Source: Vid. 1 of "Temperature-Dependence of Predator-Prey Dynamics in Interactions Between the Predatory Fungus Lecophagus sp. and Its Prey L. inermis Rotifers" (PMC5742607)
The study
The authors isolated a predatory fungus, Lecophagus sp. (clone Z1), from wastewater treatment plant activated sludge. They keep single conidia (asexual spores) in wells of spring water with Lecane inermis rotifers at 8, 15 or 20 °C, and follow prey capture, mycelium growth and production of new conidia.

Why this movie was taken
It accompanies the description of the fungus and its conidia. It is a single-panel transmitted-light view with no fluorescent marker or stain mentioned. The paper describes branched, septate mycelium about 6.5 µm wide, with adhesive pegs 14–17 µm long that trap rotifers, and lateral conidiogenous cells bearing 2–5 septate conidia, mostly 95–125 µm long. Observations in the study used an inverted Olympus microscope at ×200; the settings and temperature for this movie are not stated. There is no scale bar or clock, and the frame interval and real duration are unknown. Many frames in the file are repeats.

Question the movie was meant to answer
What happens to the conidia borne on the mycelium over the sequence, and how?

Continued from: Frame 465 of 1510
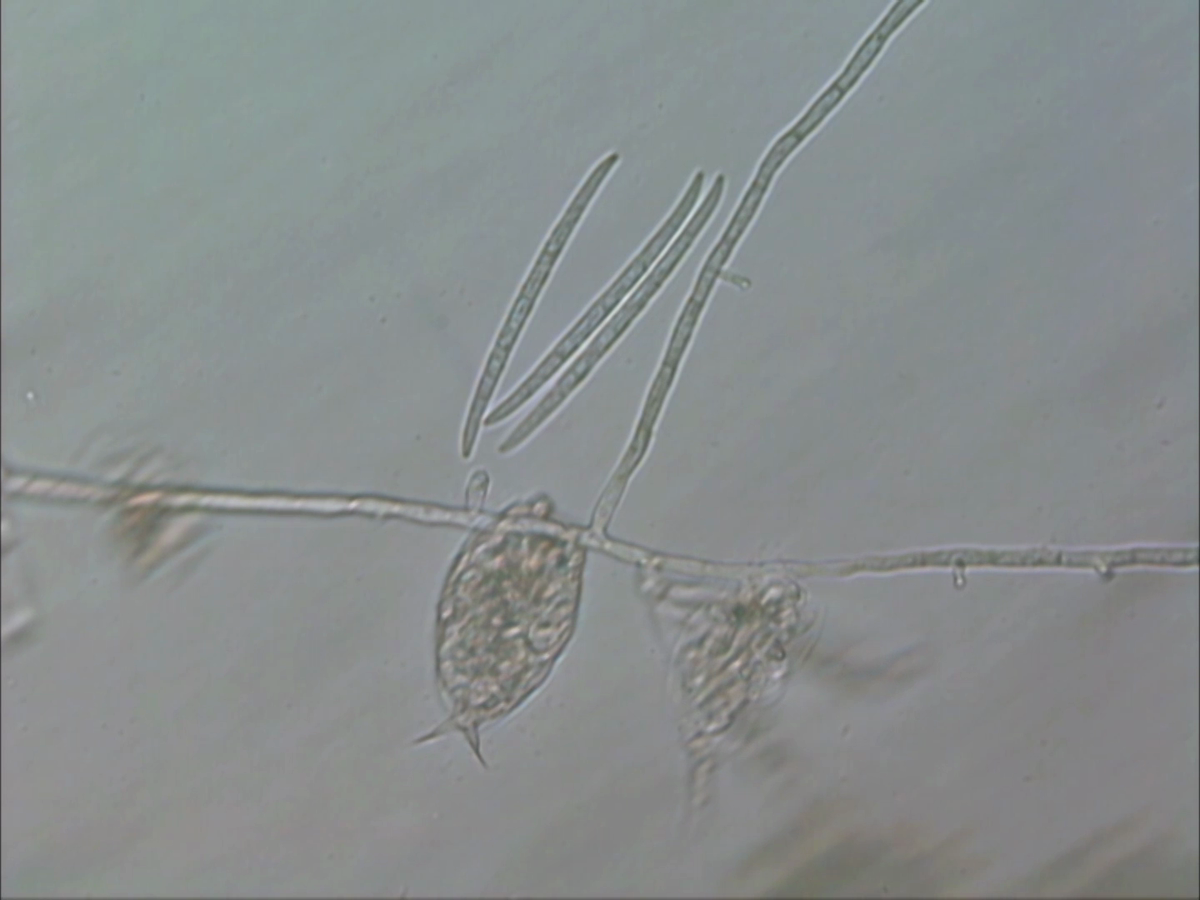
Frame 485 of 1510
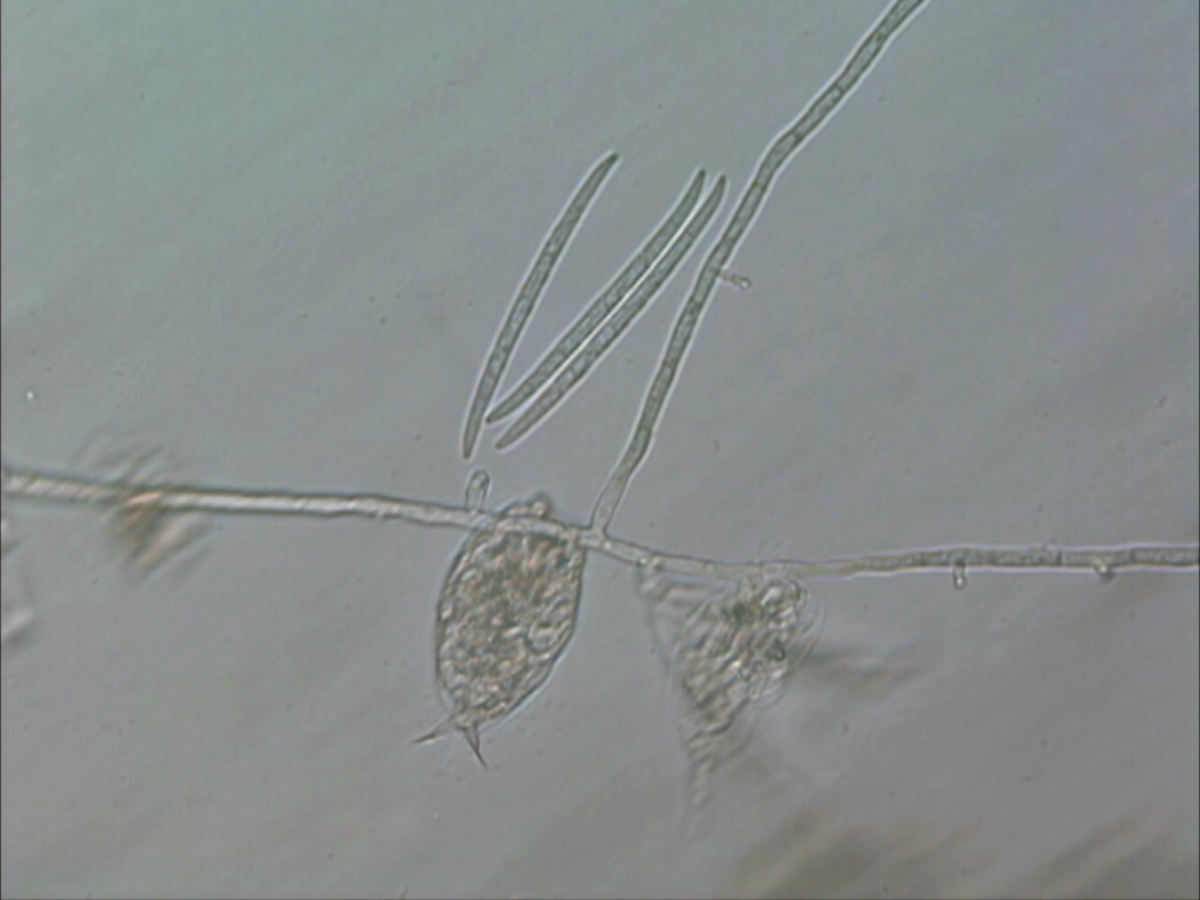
The first group's conidia have almost come to rest, so little is driving them now. The middle spore advances tip first by only about one percent of its length. The spore nearest the branch pivots by about a degree, its base closing on the middle spore and its tip edging toward the branch, which leaves the two nearly parallel with a narrow gap. The outer spore stays in place beside the bare conidiogenous cell. This slow settling suits weak residual flow, or drag from a nearby surface or thin mucilage; nothing suggests active movement.

The second cluster is still opening. The dark blur passing beneath the second prey moves on toward the first prey, and a thin strand appears along the near flank of the second prey, running from the hyphal projection. The two probably belong to one spore swinging about its base at the projection, while other strands stay behind across the prey. The hyphae keep their sharpness, so a change of focus does not explain it. The first group's spores remain intact, without germ tubes or pegs.

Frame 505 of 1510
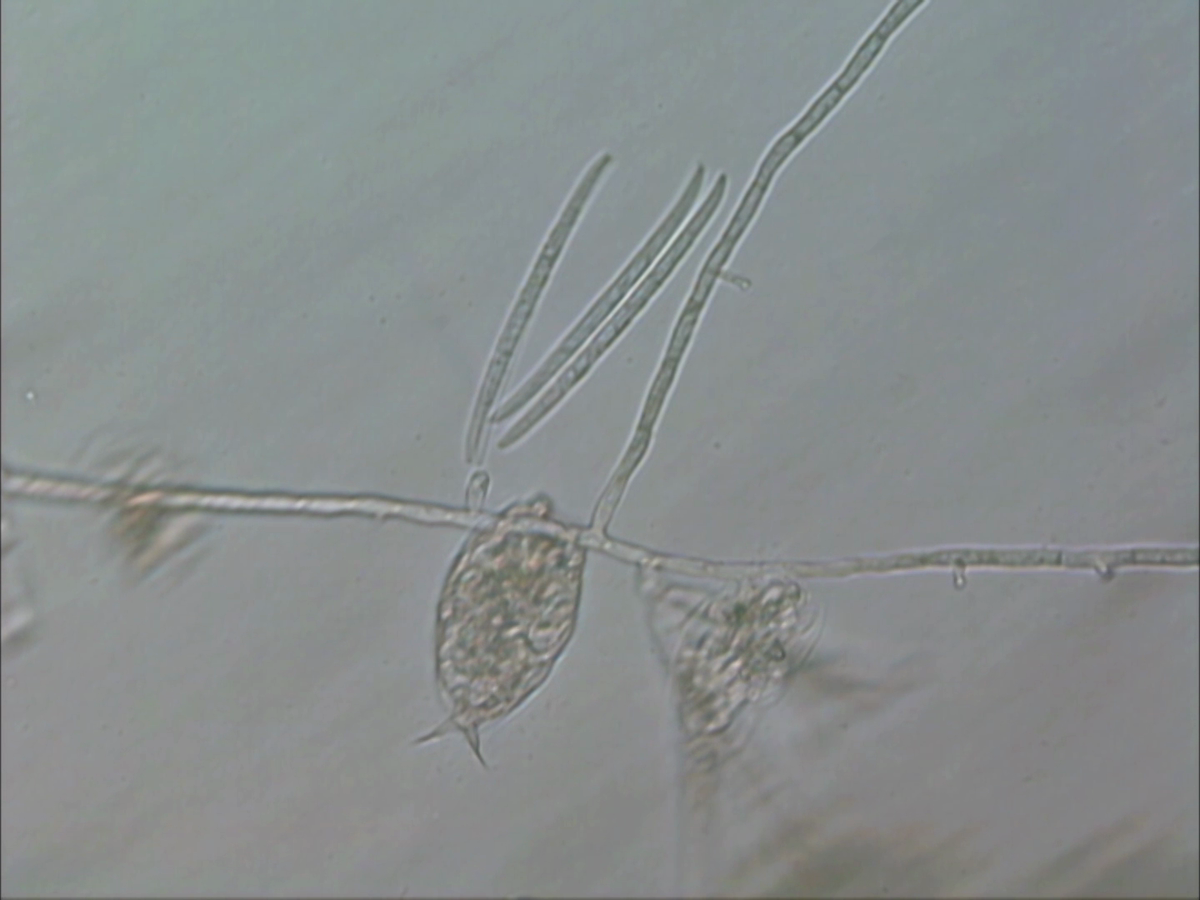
The outer conidium begins to turn again, so the near-rest of the previous note was only a pause. It pivots by about two degrees, its tip swinging away from the branch hypha and its base slipping toward the bare conidiogenous cell. Its basal half looks pale and doubled because two successive positions overlap there, so it is caught in mid-movement and has not lost its contents. It is evidently not stuck to a surface.

The other two stay nearly parallel, shifting by only a percent or two of their length. Such unequal motion suits weak local flow or uneven sinking. The outer spore's base nearly meets the conidiogenous cell in projection, but contact or reattachment is not shown.

In the second cluster, the swinging strand now lies along the near flank of the second prey and over its lower end, which is why that end changes appearance. Its outer part continues faintly beyond the prey, so it is probably a whole spore, still out of focus and apparently seated at the hyphal projection. The hyphae hold still, and no germ tubes or pegs appear.

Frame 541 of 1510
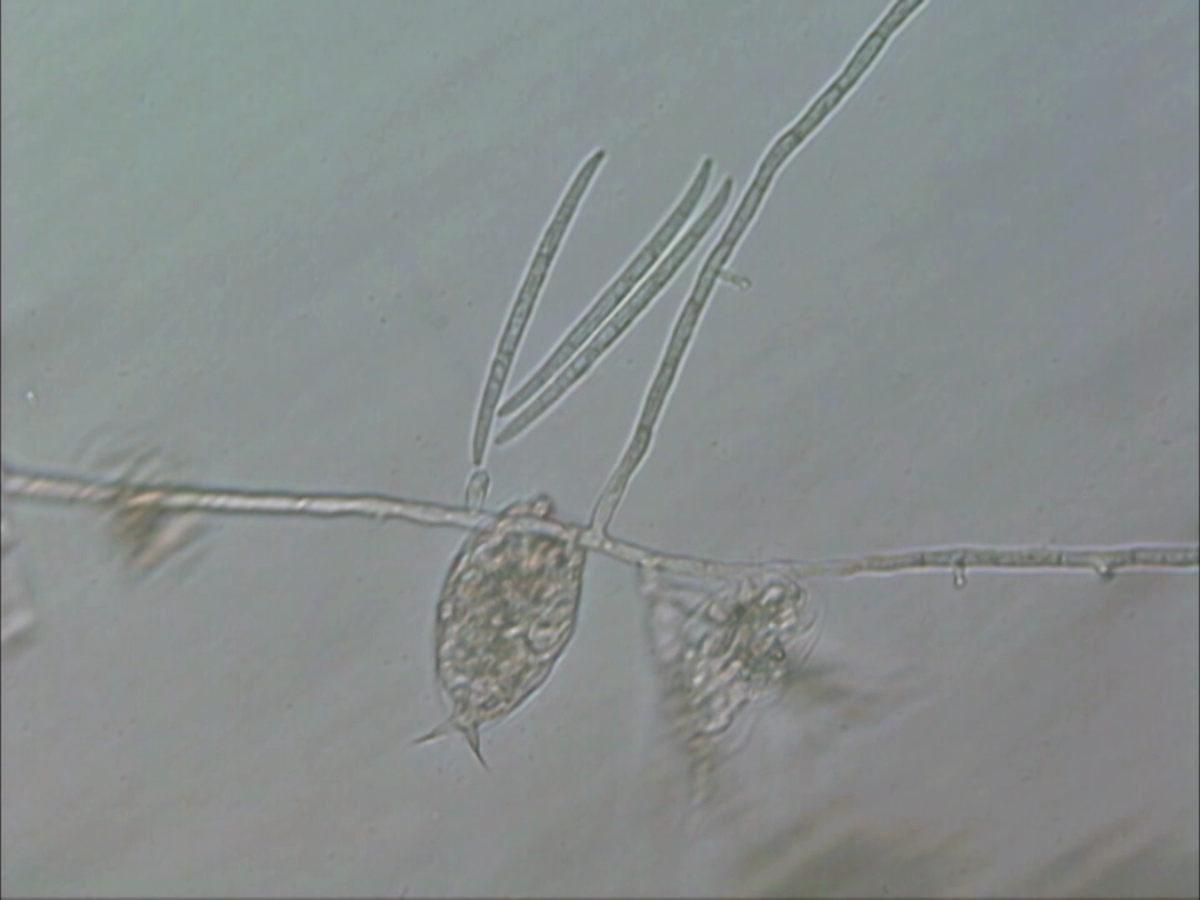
The outer conidium completes its small turn, about two degrees further with its tip away from the branch hypha. Its outline is single and crisp again early in the interval, and the vacuoles show along its whole length down to a closed base, so the pale doubling was movement and its contents are intact. Its base lies almost end to end with the bare conidiogenous cell, but a narrow gap remains, so there is no sign of reattachment.

The middle spore glides tip first by a few percent of its length. The spore nearest the branch turns about two degrees in the opposite sense to the outer one, opening the gap between their tips. Such small, unequal movements still fit free spores in weak, uneven flow.

The second cluster's swinging strand moves further from the second prey while nearby hyphae stay sharp: a banded edge follows the prey's near flank, and a faint straight line now hangs beyond it, pointing nearly straight away from the main hypha. It still seems to turn about the hyphal projection, as a spore held at its base would. No germ tubes or pegs appear.

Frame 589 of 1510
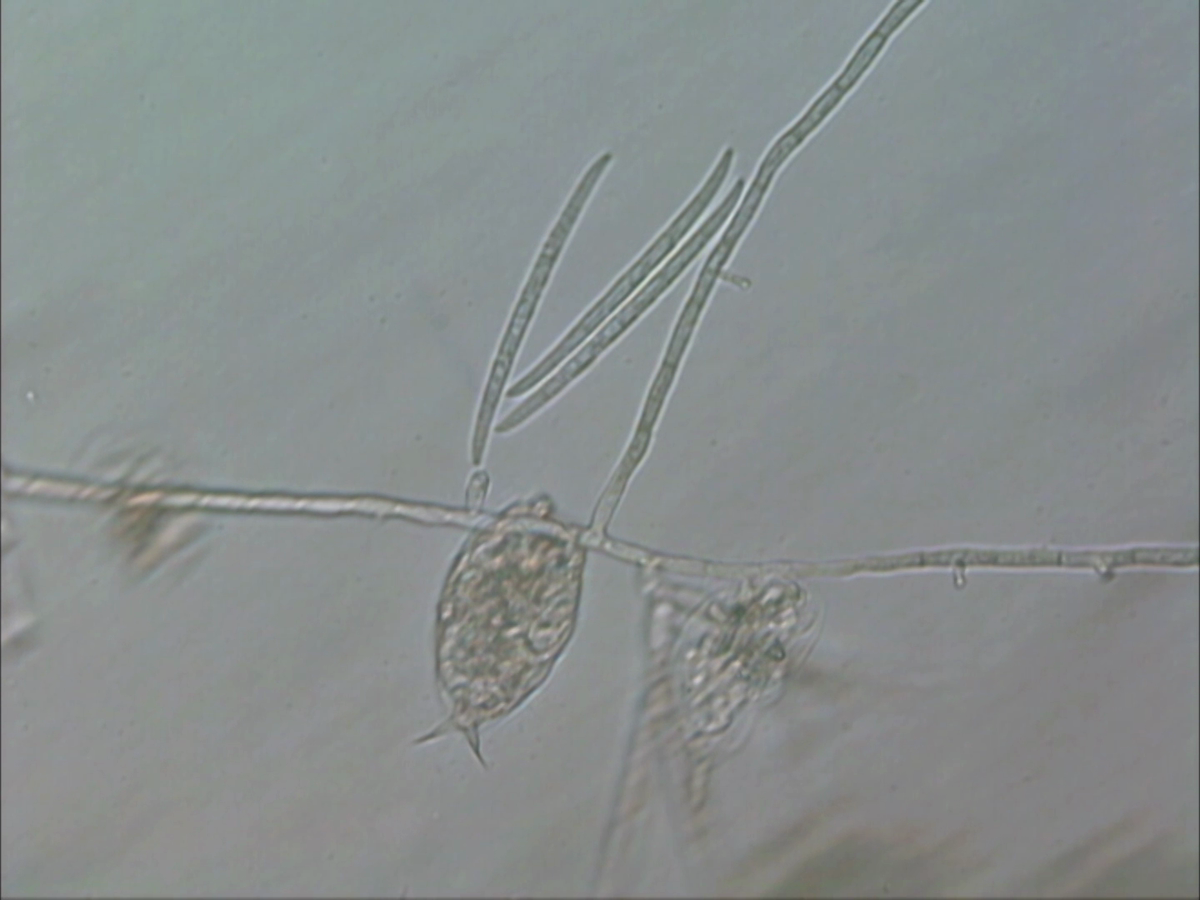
The second group of conidia is opening wide on the other side of the hypha. Its swinging strand comes clear of the second prey and points toward the first prey's side, abruptly sharper and then staying, and makes a narrow fan with a shorter, fainter strand. It seems to arise at the small projection from the hypha, and its visible length suits a conidium. It has turned about that projection from beneath the second prey, so the members are parting while at least this one still looks joined at the base, as in the first bundle. Septa and tips are still not clearly resolved, so the identity is probable rather than proven. The blurred streak beyond the second prey meanwhile weakens, as other members shift.

The two inner free spores glide tip first by roughly five percent of their length, bringing the nearer one almost to the branch hypha. The outer spore pivots about its base by one or two degrees, reversing part of its earlier turn. This gradual, unequal motion still looks passive. The first conidiogenous cell stays bare.

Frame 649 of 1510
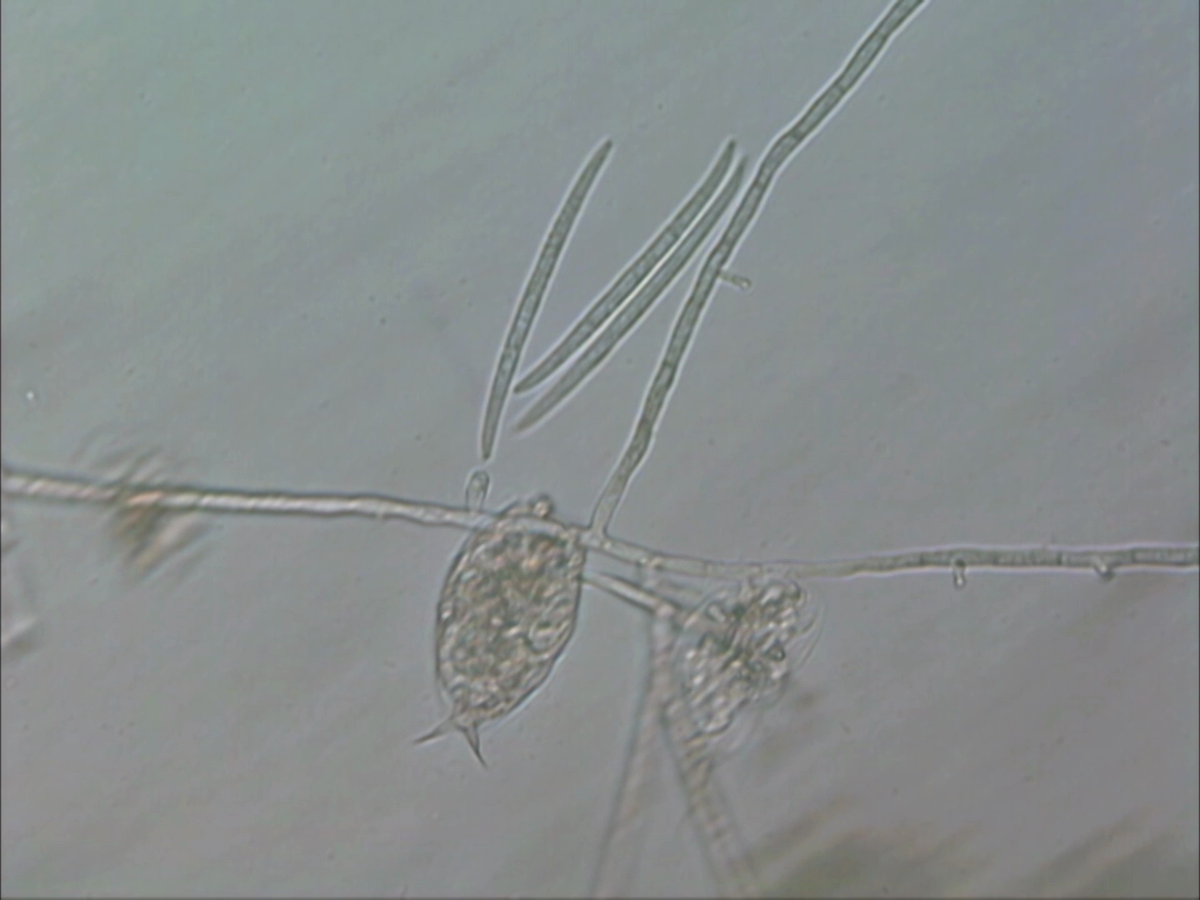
The second group of conidia keeps loosening, and one of them has probably been released. A slender rod slides into view between the two rotifers: first a short end just past the hyphal projection, then within a few images its full reach from the first prey's flank, across the projection, to the second prey. The blurred streak beyond the second prey disappears at the same time. A spore that had been lying across that prey has probably slid lengthwise past the projection, which a conidium held there by its base could not do, although its far end is hidden. Just afterwards, the short lower strand gives way to a longer, banded one angled away from its neighbour, widening the fan. The banding strengthens the reading of septate or vacuolate spores. The hyphae stay sharp and still, so the spores themselves must have moved.

The free spore nearest the branch pivots by about four degrees, its base moving toward the branch and blurring, so it is again tilting in depth. The outer spore glides tip first by about three percent of its length, slightly widening its gap from the bare conidiogenous cell. Both movements suit passive drift.

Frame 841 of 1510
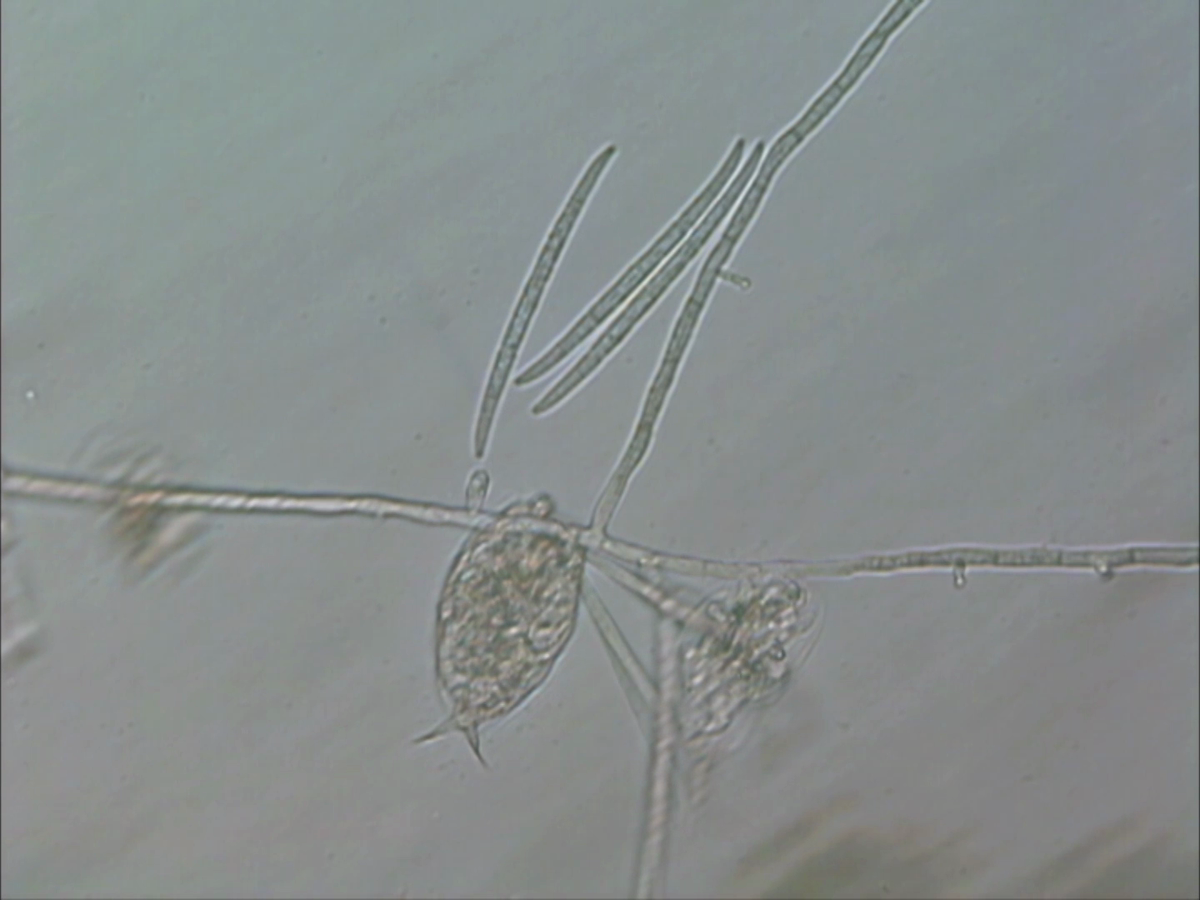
The second group of conidia is still coming apart, and at least one of them is probably no longer held firmly. The long strand pivots gradually by some eight to ten degrees until it points almost straight away from the main hypha. Late in the interval, the banded spore beyond it largely disappears as a pale, slender rod abruptly emerges beside the first prey's flank. The two lie roughly along one line, so the spore may have slid lengthwise behind the long strand by nearly half its length, which would require a freed base. A different, previously hidden spore swinging out is also possible, because the crossing hides the rod's far end. The earlier rod between the prey persists and tilts slightly, so the new rod is not simply that one displaced.

The free spore nearest the branch glides tip first by about six percent of its length, its tip now meeting the branch hypha in projection. Its base sharpens as it levels out. The outer spore turns about two degrees, tip toward the branch. The first conidiogenous cell stays bare, and the sharp, stationary hyphae favour passive spore movement.

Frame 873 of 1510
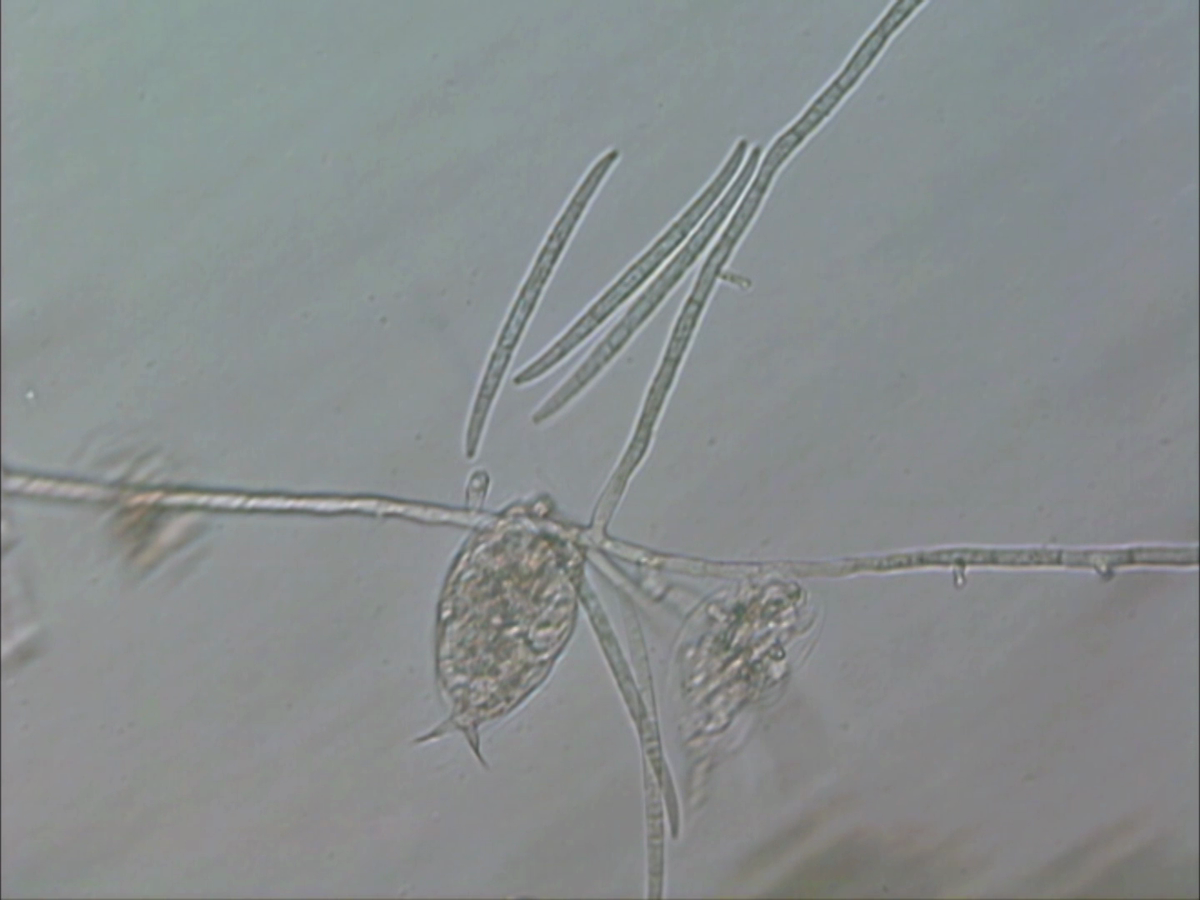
The second group's conidia keep loosening, and one is now identifiable as a spore. The pale rod beside the first prey's flank sharpens gradually into a slightly curved, banded conidium whose tapered tip extends past the long strand, so the far end I called hidden is free. Its other end disappears beside the prey, so detachment remains unproven, and whether it slid or swung out is still open.

Late in the interval the long strand's inner part shifts abruptly toward this spore and narrows to a thin end. That inner end is probably loose and sloping in depth, and a weak contact may have given way. The rod between the prey fades at the same time, leaving a short, blunt projection near the hypha, possibly a peg or a bare conidiogenous cell. A small focus change may contribute, but cannot produce the sideways shift.

The first group's outer spore turns about two degrees, and the one nearest the branch blurs at its base, probably tilting again.

